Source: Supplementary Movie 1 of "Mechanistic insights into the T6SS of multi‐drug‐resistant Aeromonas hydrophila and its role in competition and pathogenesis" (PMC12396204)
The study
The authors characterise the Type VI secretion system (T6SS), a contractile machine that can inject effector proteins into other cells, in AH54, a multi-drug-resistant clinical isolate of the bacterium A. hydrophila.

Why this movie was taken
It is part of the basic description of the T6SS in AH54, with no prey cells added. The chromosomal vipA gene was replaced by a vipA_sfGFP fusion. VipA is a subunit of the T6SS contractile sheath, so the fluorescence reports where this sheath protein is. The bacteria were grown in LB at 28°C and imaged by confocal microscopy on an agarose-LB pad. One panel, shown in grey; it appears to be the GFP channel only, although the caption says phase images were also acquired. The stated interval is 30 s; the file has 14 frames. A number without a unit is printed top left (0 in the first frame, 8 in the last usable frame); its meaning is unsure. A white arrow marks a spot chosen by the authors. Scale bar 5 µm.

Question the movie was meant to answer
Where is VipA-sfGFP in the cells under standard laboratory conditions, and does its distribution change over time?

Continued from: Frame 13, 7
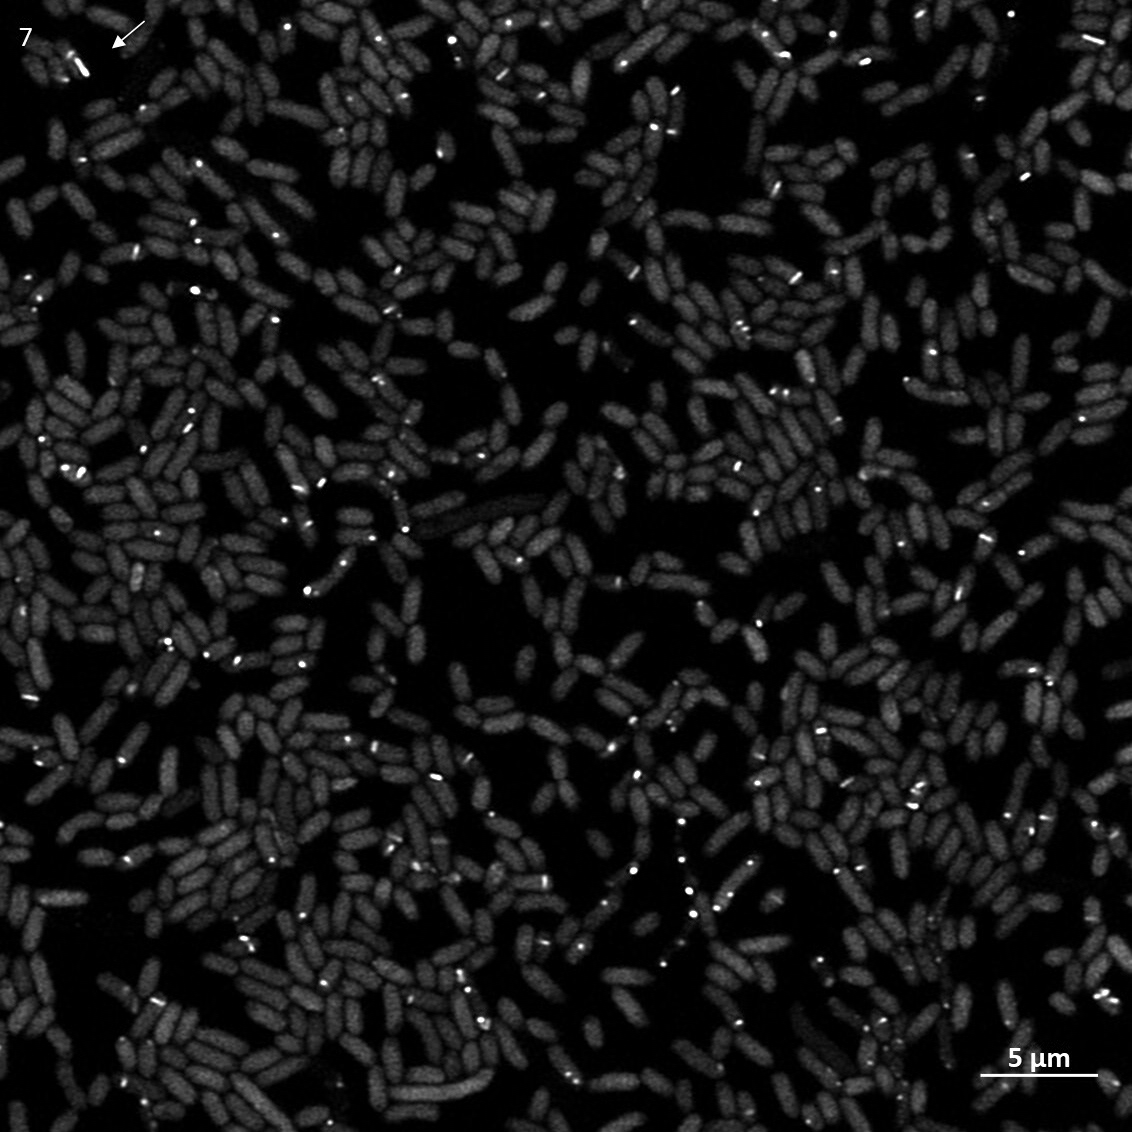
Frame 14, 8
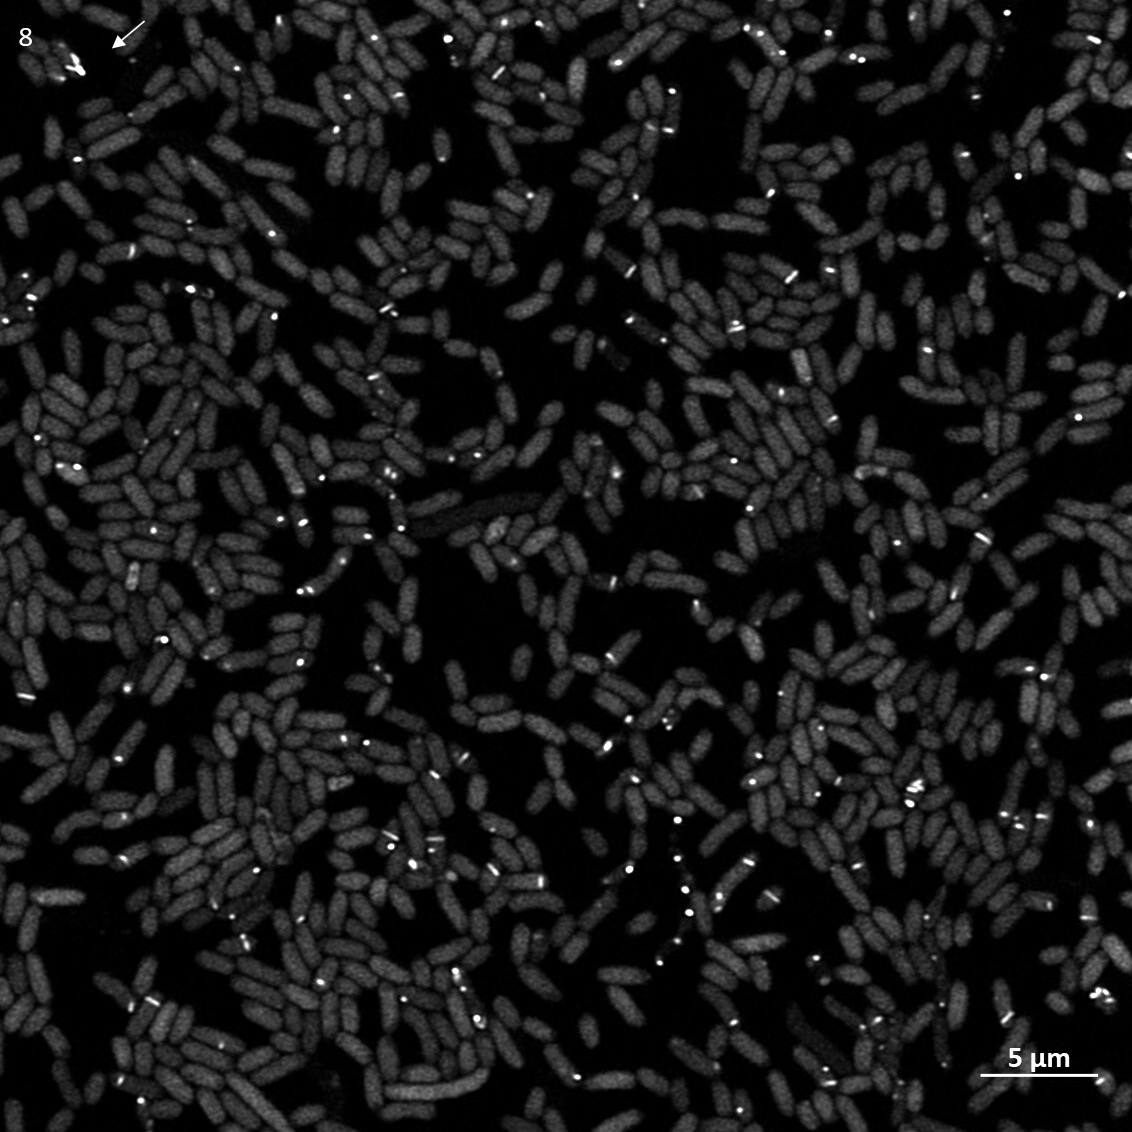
The contracted sheath in the arrowed cell changes shape but is not cleared. Most of the roughly 1 µm rod remains, now bent, and a second bright arm of about 0.6 µm runs from its polar end across the cell, while the spot near the other end fades. The bright structures together hold at least as much VipA as before, so net disassembly is not visible here. A new sheath beside the old rod, or a broken rod splaying apart, could both look like this.

In the close-up group, at least two short, bright rods shrink to round spots in one interval, so clearance of fired sheaths often passes through a compact remnant. Other foci vanish entirely. Assembly keeps pace: a cell with clustered foci now carries a transverse bar beside a focus, and two others extend a spot or dim streak into a bar. Two transverse sheaths remain extended, so waiting time still varies widely between cells.

Without added prey, VipA thus keeps moving between the cytoplasmic pool and sheaths, asynchronously across the population. The nearly empty row still keeps its spots, reinforcing that some foci are inert. Effector release itself remains unseen.

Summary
*A. hydrophila* AH54 makes VipA in nearly every cell, mostly as a diffuse cytoplasmic pool, and about a fifth of cells carry it in bright foci or T6SS sheaths at any moment. In other T6SSs, sheaths extend from a membrane-anchored baseplate, contract within milliseconds to about half length (PMC5511345) and are dismantled by ClpV. The movie fits this cycle. The clock numbers fit minutes rounded from about 35 s per frame, close to the stated 30 s.

At 0, bars and foci coexist with diffuse VipA. By 1 to 2, foci lengthen into bars, some sheaths shorten and disappear, and the arrowed cells lose and then rebuild structures. Between 2 and 4, one cell's cytoplasm darkens by almost half as a 1.2 µm lengthwise sheath grows; by 5 this sheath has collapsed to a spot at the pole where it began, and the pool has only partly recovered. By 6, an arrowed cell builds a 1.6 µm sheath outward from one pole, and by 7 it is a thicker 1 µm rod at that pole. By 8 the rod is bent with a second bright arm beside it, without net loss of bright VipA. Neighbouring cells do this unsynchronised. Contraction is too fast to see here, and the roles of ClpV and effector release are inferred.

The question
VipA-sfGFP is diffuse in the cytoplasm of most cells and concentrated in foci or bars in a minority, often crossing the cell and occasionally running along it. Its distribution changes repeatedly, without added prey, as structures form, shorten and vanish. The movie answers both parts clearly: frame 0 shows the locations, and 0 to 2 and 5 to 7, especially the arrowed cell, show the change. It answers the mechanism only partly. It cannot establish firing, secretion or what each focus is. Some losses, especially between 2 and 3, are partly a change of focus, because persistent spots dim then too; shortening is safer evidence than fading. In the study's other movies, filmed with *E. coli* prey, a strain without VasK shows mostly diffuse VipA and far fewer bright structures than the wild type, so most structures probably need a complete machine. "Standard conditions" here means crowded siblings on an agarose-LB pad, which may differ from liquid culture.

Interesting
1. Some sites re-arm repeatedly. The central group carries clustered structures at 0, almost none at 3, a stack at 5, mostly one sheath and a spot early in 6, and bright structures again at 8. Baseplates may be reused, or contact with siblings may trigger assembly. Repetition is fairly certain, its cause is not. Test: label a baseplate protein, image at about 1 s, and compare isolated with touching cells.

2. Lengthwise sheaths far outgrow transverse ones, suggesting that the opposite envelope and the VipA pool limit length. In *V. cholerae*, sheaths lengthen with cell diameter (PMC5511345), and loss of TagA lets them run on along the cell (PMC6745524). Confidence is moderate, from two clear cases. Test: vary cell width and, separately, VipA/VipB expression, then measure sheath length and pool depletion.

3. A row with almost no visible cell body, about a fifth of the usual diffuse VipA, keeps its spots from 0 to 8. These may be inert VipA in damaged cells. Persistence is clear, cell death is a guess, though in the study's wild-type movie with prey a cell stained by the dead-cell dye propidium iodide also keeps bright VipA spots. Test: add that dye and tagged ClpV here, and compare a mutant unable to fire.

